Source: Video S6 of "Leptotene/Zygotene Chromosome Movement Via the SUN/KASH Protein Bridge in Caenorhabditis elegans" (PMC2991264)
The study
The authors film germline nuclei in living adult hermaphrodites, immobilised with levamisole, during early meiotic prophase (leptotene/zygotene, the gonad's "transition zone"). They follow SUN-1, an inner nuclear envelope protein, in wild type and in various meiotic mutants.

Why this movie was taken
It is one of the synaptonemal complex mutants. The worms are syp-2(ok307), defective in SYP-2, a central region component of the complex that joins paired homologous chromosomes. The nuclei are from the distal part (first half) of the transition zone; another movie covers the proximal part. The only marker is SUN-1::GFP (shown white on black); its bright aggregates are taken to mark where chromosome ends attach to the nuclear envelope. Three side-by-side panels show three independent, enlarged nuclei. Images are maximum projections of optical sections 1 µm apart. The methods give one stack every 5 s for 15 min; this file has 90 frames and no clock, so its exact time step is uncertain. Scale bar 2 µm.

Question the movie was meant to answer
How many SUN-1 aggregates are there in these nuclei, where are they, and how do they behave over time?

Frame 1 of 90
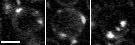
In these early prophase germ cells, chromosome ends are tethered to a nuclear envelope that can move them. SUN-1 spans the inner membrane and pairs with the KASH protein ZYG-12 in the outer membrane. Other work in worms shows that this bridge connects chromosome ends, through their pairing centres, to dynein and microtubules outside. Attached ends then travel in the envelope, meet and part, which helps the six homologous pairs find one another. Normally SYP-2 helps build the synaptonemal complex that locks correct partners together. Without it, homologues may still pair at their pairing centres but cannot synapse, so the movie tests how attachments behave when that lock is missing.

All three nuclei have already gathered SUN-1 into a few unequal aggregates, fewer than the twelve expected if every chromosome were attached and resolved separately. The left and middle nuclei keep a faint SUN-1 rim, with aggregates lying on it; the middle one carries an elongated patch along the envelope plus weaker spots, the lowest possibly belonging to a neighbour. The right nucleus has two large aggregates with a small one between them. The large ones probably hold several chromosome ends, although projection can overlay separate attachments. Movement cannot be judged yet.

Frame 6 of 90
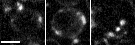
Chromosome-end attachments are already exchanging partners, most clearly in the right nucleus. Its larger aggregate puts out a small SUN-1 spur, which separates and crosses to the small middle aggregate as a short string of spots. Within about three frames the middle aggregate is compact and bright, while the donor is smaller and dimmer. A group of attached ends has probably split, with some pulled along the envelope into another group. This supports the idea that the large aggregates hold several ends, although refocusing could add to the brightness change. The third aggregate hardly moves, so the whole nucleus did not simply shift.

In the middle nucleus, one aggregate slides roughly half a micrometre along the rim, as expected for an envelope-bound attachment, while the elongated patch stays put and gains a weaker spot at one end. The left nucleus's brightest aggregate shifts late, beside a spot that may be a neighbour's. Thus movement, splitting and joining do not require SYP-2.

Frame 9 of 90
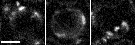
Attached chromosome ends move in bursts, as expected if dynein pulls intermittently on the SUN-1/ZYG-12 bridges. In the left nucleus, one aggregate creeps, then dims and spreads, then reappears about 0.8 µm along the envelope within a single frame, with a bright leading focus and a fainter tail. Such a tail suggests that several ends were stretched apart, some leading and others lagging, although a fast-moving patch also smears during a stack. The brightest aggregate parts from the small spot touching it, then stays nearly still, so the nucleus did not rotate as a unit.

In the middle nucleus, the lower aggregate stretches into a dimmer arc along the rim while the elongated patch again holds its position, losing the weaker spot it had just gained; that contact was brief. In the right nucleus, a faint spot nears the outer large aggregate and joins it as a hook, probably another loose association rather than lasting fusion.

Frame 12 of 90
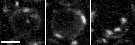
Attached ends continue to regroup, and the groups loosen as readily as they form. In the right nucleus, the hook on the outer aggregate thins and is gone by frame 12, leaving a compact aggregate and a faint spot some way off. That supports the earlier guess of a loose association. The middle aggregate lengthens but keeps its place.

In the middle nucleus, the stretched arc gathers into a short, bright patch near one end of its former span, as if lagging ends caught up with the leaders. The elongated patch still holds its position, now with a faint tail along the envelope.

In the left nucleus, the brightest aggregate, nearly still until frame 10, spreads and slides about half a micrometre along the rim. The other aggregate fades, and a spot appears inside the rim's outline, probably on the nucleus's upper or lower face. It may be part of that aggregate, but the rim also sharpens here, so a focus shift could explain some of the dimming and the new spot.

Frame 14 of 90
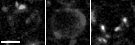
Chromosome-end attachments in the right nucleus separate in another sudden burst. The group that shed the early spur, at the opposite end of the row from the outer aggregate, stays almost in place through frame 13. By frame 14 most of its SUN-1 lies about 0.9 µm away, farther from the other two aggregates, as a compact focus trailing toward a faint spot. That spot sits where this donor group's weaker lower part had been, so dynein probably pulled one set of ends away while others stayed behind. The other two aggregates barely move, which argues against whole-nucleus rotation, although a focus change may contribute to the new brightness.

In the left nucleus, the brightest aggregate reverses its slide and by frame 14 is back about 0.6 µm, beside the small spot it had left, gaining intensity. If that spot belongs to a neighbour, this is only apparent contact.

In the middle nucleus, the aggregates keep their positions. Their uniform dullness in frame 14, shared by the spot outside the nucleus, looks like a clipped intensity scale, so it is not evidence that SUN-1 dispersed.

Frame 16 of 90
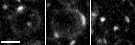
The donor group in the right nucleus is pulled again, without a pause. By frame 15 it has jumped another 0.8 µm or so, ending about 1.5 µm from where it stood two frames earlier, then stops. The faint spot it left behind is slower to follow, as expected if laggard ends are only loosely associated. The middle aggregate only changes shape, so the pull was probably local rather than a nuclear rotation. The outer aggregate at the far end stretches, dims and slides about 0.3–0.4 µm, leaving a faint spot of its own. Three main groups remain, with no merging.

In the left nucleus, the spot inside the rim's outline drifts about 0.4 µm while condensing from a faint streak, which makes a real attachment on the upper or lower face more likely. The small spot beside the brightest aggregate moves outward, off this envelope, supporting the idea that it belongs to a neighbour.

In the middle nucleus, SUN-1 patches are bright again in their old places, confirming that frame 14's dullness was a display fault. The elongated patch still barely moves but regains a faint tail along the envelope, perhaps a few loosely associated ends.

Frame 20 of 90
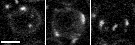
Attached chromosome ends keep shifting within their groups, but no groups merge. In the right nucleus, the outer group jumps about 0.3 µm back toward the faint spot it left behind, within a single frame, and becomes compact again. It then holds, still separate from the spot, so the pulls can partly reverse. The donor group instead creeps back about as far over several frames and loosens from a tight focus into a lobed cluster, probably several ends drawn slightly apart, while its own faint laggard spot trails to about 1 µm from it. The middle group bends, then straightens into a short rod without travelling. The different timing argues against rotation of the whole nucleus.

In the middle nucleus, the elongated patch loses its faint tail and slides slightly toward where the tail lay, perhaps gathering those ends. The lower aggregate stretches along the rim and shortens again in place.

In the left nucleus, the brightest aggregate and the spot inside the rim shift the same way together, and the neighbouring spot follows partly. Most of this is probably shared drift, not independent pulling on attachments.

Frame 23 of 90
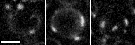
The envelope attachments move independently again in the left nucleus. The interior spot travels about 0.7 µm outward and reaches the lower rim by frame 22, broader than before. The brightest aggregate then moves about 0.4 µm the opposite way, becoming rounder and more diffuse. A SUN-1 spot outside the nucleus stays put, so the shared drift suggested earlier cannot explain this divergence. Arrival at the rim supports the view that the interior spot was an attachment on the nucleus's upper or lower face.

In the middle nucleus, the lower-left aggregate slides about 0.6 µm along the rim by frame 22, then pauses. The elongated patch creeps about half as far in the same rotational sense, so slight nuclear turning may contribute, with extra local pulling. Frame 21 repeats the clipped display.

The right nucleus's three groups reshape without travelling far. The donor group compacts, stretches diagonally and shortens again, while the middle rod swings its axis. Probably ends within each group are being pulled unequally, still without merging.

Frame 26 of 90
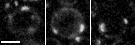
Attachment groups in the right nucleus now appear to merge. The middle rod holds through frame 24, stretches by frame 25 into a thin streak pointing toward the donor group about 1.3 µm away, and is gone by frame 26, when that group is larger and brighter with at least two foci. Probably leading ends were pulled along the envelope and the rest followed, rejoining the group that had sent ends to the rod early on. A loss of focus could hide the rod, but would not readily explain the recipient's gain, which is about what the rod had carried. Two main groups remain; whether this joining lasts is unknown, since SYP-2 is absent.

In the middle nucleus, the long-static elongated patch shortens and jumps about 0.6 µm along the rim by frame 26. The lower-left aggregate shifts slightly in the opposite rotational sense, so turning cannot explain both and local pulling is likelier. Frames 24 and 25 repeat the clipped display.

In the left nucleus, the brightest aggregate elongates and slides about 0.5 µm along the envelope, while the lower spot fades, perhaps spreading or leaving focus.

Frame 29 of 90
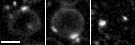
Attached chromosome ends in the middle nucleus make one of the longest jumps so far. The once-static elongated patch barely creeps until frame 27; by frame 28 most of its SUN-1 has moved about 1 µm along the rim, leaving a weak spot at the old site. By frame 29 that spot is gone and the patch is larger, as expected if leading ends were pulled away and laggards caught up. The lower-left aggregate slides only about 0.2 µm in the same rotational sense, so nuclear turning cannot explain most of the jump. The patch now lies beside the stationary spot outside the envelope, probably a neighbour's.

In the right nucleus, the merged group stretches, then compacts into a bright mass without releasing the rod. Joining can therefore outlast several frames without SYP-2, though this does not show synapsis. Both main groups shift the same way, perhaps partly whole-nucleus movement.

In the left nucleus, the lower spot sharpens again briefly as it drifts inward, then blurs by frame 29. Its earlier fading was not permanent loss, and such flickering probably reflects loosening or small focus changes.

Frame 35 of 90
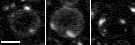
Groups of attached chromosome ends come apart as well as join. In the right nucleus, the merged group holds through frame 31, then sends out a SUN-1 spur; by frame 35 a small focus stands about 1 µm from the curved main group. A second small focus, about 1.4 µm away, lies near a weak rim spot that was already there before the split, so only the nearer one clearly comes from the merged group. Some ends were probably pulled away, so the merger has partly loosened. Their path differs from the rod's route in, so these may not be the same ends. A focus change could contribute, but not readily a spur that detaches while the main group stays bright. The outer group creeps about 0.4 µm and dims.

In the middle nucleus, the large patch slides back along the rim by frame 32, splits across about 0.8 µm in frame 33, with most SUN-1 in the farther focus, then regathers there. The outside spot moves off independently, supporting a neighbour's origin. The lower-left aggregate's slower slide suggests some nuclear turning, which cannot explain the split.

In the left nucleus, the interior spot reaches the side rim, pauses, spreads, then condenses about 0.9 µm away, near the lower rim.

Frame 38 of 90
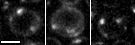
Attached chromosome ends in the left nucleus now glide steadily rather than jump. The brightest aggregate travels about 0.8 µm along the envelope in three similar steps, staying elongated and intact, so its ends are probably pulled as a unit. A weak rim spot and the lower spot shift in the same rotational sense, but only about 0.2–0.4 µm; slight nuclear turning may therefore contribute, with extra local pulling on the brightest group.

In the middle nucleus, the large patch loosens again. By frame 37 a small focus stands apart near the rim while the rest spreads inward, probably over the upper or lower face, and by frame 38 both parts are dimmer. The lower-left aggregate instead condenses almost in place.

In the right nucleus, the curved main group rounds up, while the two small foci join into a streak and fade to a weak rim spot about 1.5 µm away. These ends have not rejoined it, supporting real separation. The outer group shifts about 0.4 µm toward the main group without contact.

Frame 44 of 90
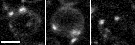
Attached chromosome ends regroup locally, without a new lasting merger. In the middle nucleus, the parts of the divided patch draw together by frames 39–40 into a broad group at the lower rim, but two crests about 0.4–0.6 µm apart can still be made out, most clearly in frame 42. Its ends probably stay loosely associated. The lower-left aggregate hardly travels.

In the left nucleus, the brightest aggregate ends its glide, returns about 0.4 µm by frame 40, then stops and spreads into a lobed cluster. The lower spot drifts about 0.6 µm inward and fades, in the opposite rotational sense, so nuclear turning cannot explain both. A bright focus appears abruptly at the upper-left edge in frame 43 and remains; because faint neighbouring spots lay just outside, it may be a neighbour's attachment rather than newly recruited SUN-1.

In the right nucleus, the outer group stretches into a hook, drawing slightly away from the main group, then compacts about 0.4 µm back. It ends about as far from the main group as it began, without contact. The detached ends spread into a faint streak and still have not rejoined it. Growing image noise makes the dimming weak evidence for SUN-1 loss.

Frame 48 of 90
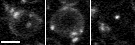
Attached chromosome ends regroup in all three nuclei, with the clearest encounter in the right one. There, the group nearest the faint streak of detached ends stays compact through frame 46, loosens into lobes in frame 47, and by frame 48 has moved about 0.6 µm to form one dimmer, multi-focus cluster with the streak. Several ends were probably pulled together without packing tightly, although projection could overlay separate attachments. The other group hardly moves, arguing against nuclear turning.

In the left nucleus, the brightest aggregate stretches along the envelope in frame 45, then gathers beside the focus that appeared in frame 43, having moved about 0.8 µm in all. The two touch without fusing. That focus dims and appears to shift outward, which favours a neighbour's origin, though their identities could be confused. The interior spot holds.

In the middle nucleus, the two crests of the broad patch pull apart into separate foci, from about 0.4 µm in frame 45 to about 0.8 µm by frame 48, the smaller lying farther along the rim, so this group remains only loosely associated.

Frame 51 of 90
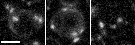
The right nucleus's loose cluster comes apart again, so the encounter reported in frame 48 was transient. By frame 49, a compact SUN-1 focus stands about 1.4 µm from the remaining cluster and about 0.8 µm beyond where the cluster's nearest lobe had been, probably a group of chromosome ends pulled away in one burst. The remainder contracts over the next two frames into a bright, short rod. The released focus and the other main group close from about 1.4 to 0.8 µm by frame 50, then stop without touching, and the focus edges back.

In the left nucleus, the interior spot moves outward and blurs in frame 50, then is gone by frame 51, when two adjoining foci lie at the side rim. It probably joined an attachment that had brightened there in frame 49, though refocusing could contribute. The brightest aggregate slides about 0.4 µm along the rim, away from the foci it had touched, which stay outside the nucleus, favouring a neighbour's origin.

The middle nucleus's attachments hold their places, its two lower foci still unfused. A focus sharpens at the upper rim, possibly shared with a neighbour.

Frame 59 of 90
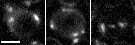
Attached chromosome ends in the left nucleus draw together into a single, tighter group. The two foci at the side rim are still distinct in frame 52, but by frame 54 they form one bright SUN-1 rod, now the nucleus's brightest, which persists through frame 59. This suggests close, sustained association without SYP-2, though not synapsis, and ends may only be too close to resolve. The formerly brightest aggregate first shifts about 0.4 µm the other way, then from frame 55 reverses, stretches and slides about 0.7 µm outward along the envelope before shortening. The side rod moves little meanwhile, so local pulling is likelier than nuclear turning.

In the middle nucleus, the two lower foci are bridged by a band in frames 54–56, then resolve again, another loose contact. The upper-rim focus spreads along the envelope.

In the right nucleus, the farthest group from the rod creeps about 0.5 µm from frame 55, while the released focus stays between them, dimmer and touching neither. No groups there merge.

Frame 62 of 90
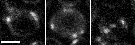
Attached chromosome ends are loosening even where they had seemed most tightly grouped. In the left nucleus, the side rod keeps its place through frame 61, then by frame 62 stretches to about 1 µm and shifts about 0.4 µm along the rim, resolving into two dimmer foci. Its ends were probably held close but never locked together, so the tighter group of the last note now looks less stable. The aggregate on the opposite side instead moves about 0.3 µm outward by frame 60, then condenses into a bright spot, as if trailing ends had caught up.

In the right nucleus, the elongated group at one end of the row holds through frame 61, then jumps about 0.6 µm and rounds up within one frame. The central focus hardly moves and stays separate, so this was probably a local pull. The group at the other end creeps about 0.3 µm.

In the middle nucleus, the two lower foci stay apart, with only weak SUN-1 between them throughout, and the other attachments stay in place.

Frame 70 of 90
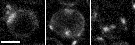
Attached chromosome ends in the left nucleus lose their side grouping. The rod keeps its place through frame 66, dims in frame 67 and is only a faint haze by frames 69–70, so its close association did not last. Its SUN-1 may have spread out, but a neighbouring spot also fades, so focus drift could hide it. Meanwhile the aggregate on the opposite side stretches into a streak about 1 µm long, probably as several ends are pulled apart. Nothing is seen crossing between the two, so transfer is unproven.

In the middle nucleus, the larger lower focus loosens into a band in frames 65–66, then regathers about 0.6 µm away by frame 67 and 0.8 µm by frame 69, inside the rim and probably on the upper or lower face. The smaller focus slides after it along the rim without joining. The lower-left aggregate stretches, then shifts slightly the opposite way, favouring local pulling over nuclear turning.

In the right nucleus, the central focus approaches the large group to about 0.6 µm, then edges back unfused.

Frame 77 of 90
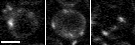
Stretched groups of chromosome ends can gather again and then jump as one. In the left nucleus, the streak from the last note stays about 1.1 µm long through frame 74, shortens to about 0.8 µm by frame 76 with its SUN-1 toward one end, then within one frame appears as a bright, compact focus about 0.8 µm along the rim, just past the streak's other end. The ends were probably drawn apart but stayed loosely associated. On the opposite side, the haze condenses into a weak focus by frame 73 and loosens again, so that attachment probably spread out rather than vanished.

In the right nucleus, the central focus and the large group draw apart, from about 0.9 to 1.2 µm. The SUN-1 between them thins and is almost gone by frame 75; a weak strand shows again in frame 76, when the large group jumps about 0.4 µm, and only faint haze is left by frame 77. This was another contact without merger.

In the middle nucleus, the interior focus reaches the lower rim and spreads. The smaller focus slides about 0.5 µm away by frame 75, then edges back. The lower-left aggregate shifts in the opposite rotational sense, favouring local pulling.

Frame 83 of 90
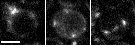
Groups of attached chromosome ends can travel far in a sustained glide and leave members behind. In the left nucleus, the focus that formed in frame 77 creeps at first, speeds up from frame 79 and covers about 1.5 µm along the envelope by frame 82. A dim SUN-1 trail is left near its starting site, so a leading group was probably pulled ahead of looser ends. The haze on the opposite side stays put, arguing against nuclear turning. By frame 83 the leading group settles back slightly and forms a multi-focus cluster beside the edge foci, which are probably a neighbour's, so this contact may be only apparent.

In the middle nucleus, the lower-rim band condenses into a focus, while the smaller one slides about 0.5 µm farther away along the rim, widening the gap. The lower-left aggregate shifts slightly in the opposite rotational sense.

In the right nucleus, one end group moves about 0.3 µm late, while the central focus remains a separate, dim streak.

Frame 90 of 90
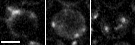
Loosened chromosome-end groups are drawing back together as the movie closes. In the left nucleus, part of the SUN-1 trail left by the long glide gathers and slides about 0.4 µm toward the leading cluster, touching it by frame 89. The focus on the opposite side stays put, so laggards were probably pulled after the leaders without the nucleus turning.

In the middle nucleus, the lower focus slides toward the smaller one, narrowing their gap from about 1.4 to 1 µm by frame 88 without joining. The lower-left aggregate spreads inward, then regathers at the rim by frame 90.

In the right nucleus, all three groups shift the same way after frame 88, probably nuclear drift. The central streak lengthens away from the large group it had met earlier and toward the group at the other end of the row, where a weak SUN-1 link appears, though the two stay distinct.

Each nucleus thus ends with only a few mobile aggregates. Without SYP-2, attachments still move, meet and part, and no observed joining became clearly permanent.

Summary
In these early meiotic nuclei, SUN-1 and its outer-membrane partner ZYG-12 are known to link chromosome ends to cytoplasmic dynein (PMC9140367). Each bright aggregate here probably holds one or several attached ends. Throughout the film, aggregates slid, stretched, split and met along the envelope, often while others in the same nucleus stayed put or moved oppositely, so nuclear rotation alone cannot explain the motion. In the right nucleus, one group moved about 1.5 µm in two frames (13–15), the middle group joined it by frame 26, and a focus separated again by frame 35. In the middle nucleus, a long-static patch began jumping by frame 26 and moved about 1 µm by frame 28, later dividing and regathering repeatedly. In the left nucleus, a rod formed by frame 54 and loosened by frame 62; another group glided about 1.5 µm over frames 77–82. If frames are 5 s apart, the film spans about 7.5 min; if it covers the full 15 min, intervals are about 10 s. No joining was clearly permanent.

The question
The movie answers partly. Each nucleus usually shows about two to four distinct SUN-1 aggregates, with brief extra foci during splitting (frames 1, 16, 35, 59, 90). They lie on the envelope: at the rim that SUN-1 outlines, clearly in the left and middle nuclei and faintly in the right one, and probably on the upper or lower face when they appear inside it. They pause, jump, glide, meet and part (frames 14–15, 26, 28, 35, 48–51, 62, 77–82), so none of this requires SYP-2. In the companion film of mutant SUN-1(G311V), foci largely keep their places for tens of frames, so movement like this is not simply a by-product of filming. The companion film of functional SUN-1::GFP changes faster from frame to frame, so SYP-2 loss may slow the motion, but differing image quality prevents a firm comparison. Exact counts remain uncertain because projection overlays attachments, neighbours intrude and weak foci fade. Chromosome identity and synapsis cannot be judged here.

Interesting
1. Groups stretch and then regather, as in the left nucleus at frames 70–77. Ends may be held by an elastic or sticky link independent of SYP-2, or simply pulled together again. In other work, homologues often stay associated at their pairing-centre ends without synapsis (PMC3158051), which could provide such a link. Stretching is clear; the cause is a guess. Filming SUN-1 with ZIM/HIM-8 pairing-centre markers, and after lowering dynein activity, would test this.

2. Attachments both jump after long rests (middle, frames 1–28) and glide steadily (left, frames 36–38 and 79–82). This could reflect different motor numbers or changing anchorage. I am moderately confident of two modes, given coarse sampling. Faster volumetric tracking with labelled dynein and microtubules could separate them.

3. The right nucleus shows a weaker SUN-1 rim than the other two, clear only when many frames are averaged. More SUN-1 may be drawn into its aggregates, or its expression, stage, focal depth or display scaling may differ. Confidence is low. Whole-nucleus intensity measurements and photobleaching of rim and aggregates would tell whether SUN-1 exchanges between them.

